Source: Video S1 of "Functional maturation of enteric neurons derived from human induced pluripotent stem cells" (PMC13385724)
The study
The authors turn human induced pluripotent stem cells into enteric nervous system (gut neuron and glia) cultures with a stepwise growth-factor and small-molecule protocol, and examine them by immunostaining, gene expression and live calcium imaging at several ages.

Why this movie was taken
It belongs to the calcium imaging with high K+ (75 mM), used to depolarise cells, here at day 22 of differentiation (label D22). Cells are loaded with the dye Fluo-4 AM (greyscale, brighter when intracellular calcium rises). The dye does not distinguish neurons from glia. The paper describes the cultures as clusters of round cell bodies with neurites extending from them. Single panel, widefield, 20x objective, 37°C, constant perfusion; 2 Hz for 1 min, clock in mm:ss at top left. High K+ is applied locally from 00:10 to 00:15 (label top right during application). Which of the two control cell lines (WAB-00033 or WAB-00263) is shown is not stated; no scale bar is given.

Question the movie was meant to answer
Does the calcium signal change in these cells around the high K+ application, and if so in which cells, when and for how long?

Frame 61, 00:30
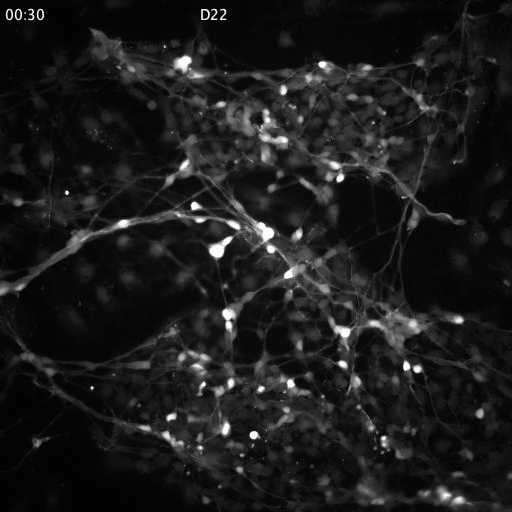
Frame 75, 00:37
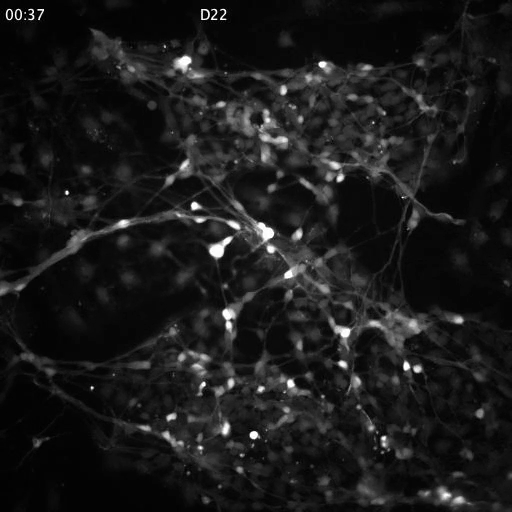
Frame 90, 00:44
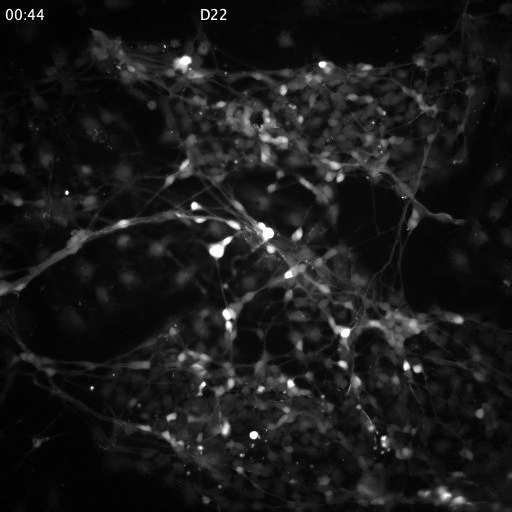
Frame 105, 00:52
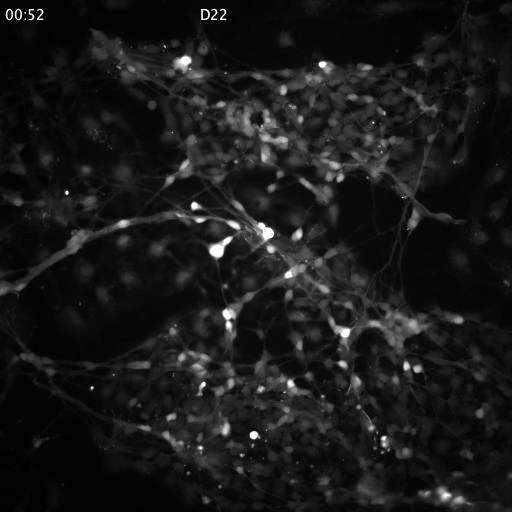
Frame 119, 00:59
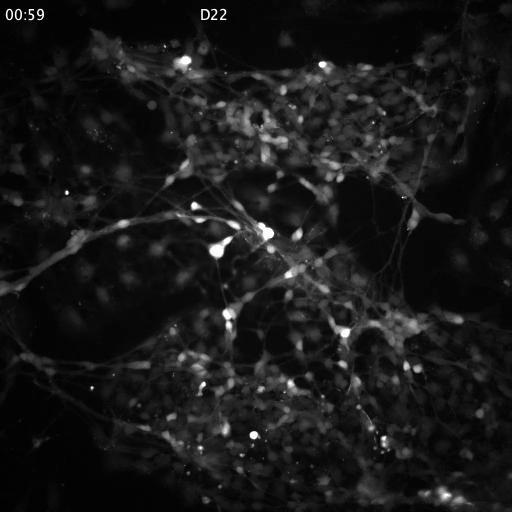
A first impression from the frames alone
One cell makes a slow, delayed calcium transient while the cell touching it recovers. Seen: this cell brightens only modestly with the K+, climbs from about 00:31 to a crest near 00:48, then starts to fall, while the cell touching it fades throughout. Established: a rise over many seconds is too slow for one action potential, and glia and progenitors often give slow store-dependent signals when ATP or transmitter activates their receptors. Inference: the cell could be a glial cell or progenitor responding after a delay to something released by depolarised neurons, which would make it a neuron-to-glia signal in a day-22 culture. Coincidental spontaneous release and transient stress beside possibly dying bodies are serious alternatives. One cell cannot establish a link to the K+.

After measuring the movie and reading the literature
One cell's slow, late calcium rise after potassium
One small round cell in a three-week-old human gut-nerve culture slowly brightened and began to fade about half a minute after a potassium pulse; this is real, but it is a single cell, and the same paper plots slow (smaller) rises in unstimulated cultures of that age, so the pulse need not have caused it.

The tests that could show a cause cannot be run here: there is no day-22 recording without K+, no blocker, no cell-type marker and no repeat. What can be said is narrower. One small round cell at (405,451) made a slow late calcium transient. It lay near 58 grey levels until about 28 s, climbed to 104 at 48-49 s and fell to 76 by the end, while the cell touching it faded throughout. The late crest survives any reasonable correction for spill from that neighbour (54-59 levels, 22.5-24 s wide at half height), but the small early step does not, so whether this cell answered the K+ promptly is open. The spot stays in place, the field drifts by no more than 0.2 px and nearby background is flat.

It is rare. Of 623 bright spots, two rose by more than 20% late and then partly recovered: this one and a weak one. My earlier statement that none of 262 early responders peaked late does not test this, because those spots were chosen for early brightening.

I favour a spontaneous transient that happened to follow the pulse, about 55%. Figure S5A plots unstimulated day-22 cells, and three of six example traces rise slowly over tens of seconds (read by eye). The text calls such events infrequent, small and long. Against this, none of the six is as large as this event, and no comparable rise appears in the 10 s before K+, although that window is too short for a rate.

A released mediator is possible, about 25%. Mouse enteric glia respond about 20 s after nerve stimulation when VPAC2 is blocked, and P2RY1 and GJA1 transcripts are present in these cultures. But one cell responded strongly in a widely depolarised field, plotted ATP responses begin within seconds, and contact with a responder is only weak evidence: 4-13% of non-responding spots lie as close, depending on threshold. A delayed intrinsic response or local stress is less likely; a dim spot 11 px away was already creeping up before K+, which is mildly in favour of local stress or spontaneous activity.

None of four older-culture movies repeats it cleanly. Fig S4 gives amplitudes without timing, and Fig 4 shows fast day-57 bursts, unlike this event. The nearest published result is the source paper's own Fig S5A; what remains new is one larger example after K+, of unknown cause. Matched normal-solution puffs at day 22, with purinergic block and a glial reporter, would decide it. Real, ordinary in kind, low interest.

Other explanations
1. Delayed response to a mediator from depolarised neighbours (glial or progenitor cell): about 25%. For: it touches a strong immediate responder; P2RY1 and GJA1 transcripts are reported at D21; mouse enteric glia responded 20.5 +/- 2.9 s after nerve stimulation with VPAC2 blocked (n = 10 glia). Against: 1 strong case although the field was widely depolarised; direct P2Y1 responses begin in about 3 s and plotted ATP responses within seconds. Adjacency neither proves nor excludes it: 4%, 7% or 13% of 151 non-responding maxima lie as close to a responder (7.6 px), depending on the responder threshold; the stricter thresholds make it somewhat unusual, but the site was chosen after the event was seen.
2. Delayed cell-intrinsic response to K+ (store release, second phase): about 10%. For: a bump at f37 survives most spill fractions (5.8-15.7 levels for 0-0.10; 0.8 at 0.15) and D43 K+ has a few second crests. Against: only 1 other, weak recovered case above 20% among 623 spots, and that one shows no prompt K+ rise.
3. Stress or injury near the very bright bodies: about 7%. For: location; a dim spot 11 px away was already creeping up before K+. Against: half the rise recovers, no movement, and the bright body stays at 154-162 levels.
4. Artefact (drift, overlying object, focus, compression): about 3%. Against: checks. The round spot being the nucleus of the crescent cell is unlikely because the crests are 31 s apart (inference from established kinetics).

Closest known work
Nearest: PMC13385724 (source, opened): slow isolated calcium rises at D22 without stimulation, Fig S5A. Differs: no K+ before them, smaller amplitude. Left as new: only that one larger example followed a K+ pulse, with cause unknown.
PMC5403822 (opened, passages): mouse submucosal plexus; delayed glial responses to electrical stimulation with VPAC2 blocked (20.5 s) and to a VPAC1 agonist (16.3 s, reduced by purinergic blockers). Same: order of delay. Differs: mouse tissue, other stimuli, blocker needed, replicated.
PMC10564127 (opened, passages): zebrafish DRG satellite glia make isolated spontaneous transients with no active neighbour. Differs: species, organ, sensor.
PMC11363105 (opened, passages): spontaneous TTX-resistant activity in E11.5 mouse gut crest derivatives. Differs: no late response to K+ in the parts read.
PMC12876838 (opened, passages): EDN3-gated calcium activity in mouse enteric crest cells. Differs: recurrent oscillations.
PMC9795003 (abstract only): delayed asynchronous rises after depolarisation in hippocampal neurons; timescale not checked.

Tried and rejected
Drift, focus, saturation, duplicated frames and a moving object: rejected. Spill from the touching cell: may explain the f31 step, cannot explain the late crest. A population of late responders: 2 of 623 spots above 20% with recovery, 1 of them weak. Two of my own counts (262 early spots; 383-spot list) rejected as tests because the known late cell was not in the lists. Pre-stimulus rate: not usable, 10 s only, and frame 21 carries a step at several bright spots. Adjacency as proof of causation: rejected as threshold-dependent and post hoc. Clean repeat in D43 K+: not found.

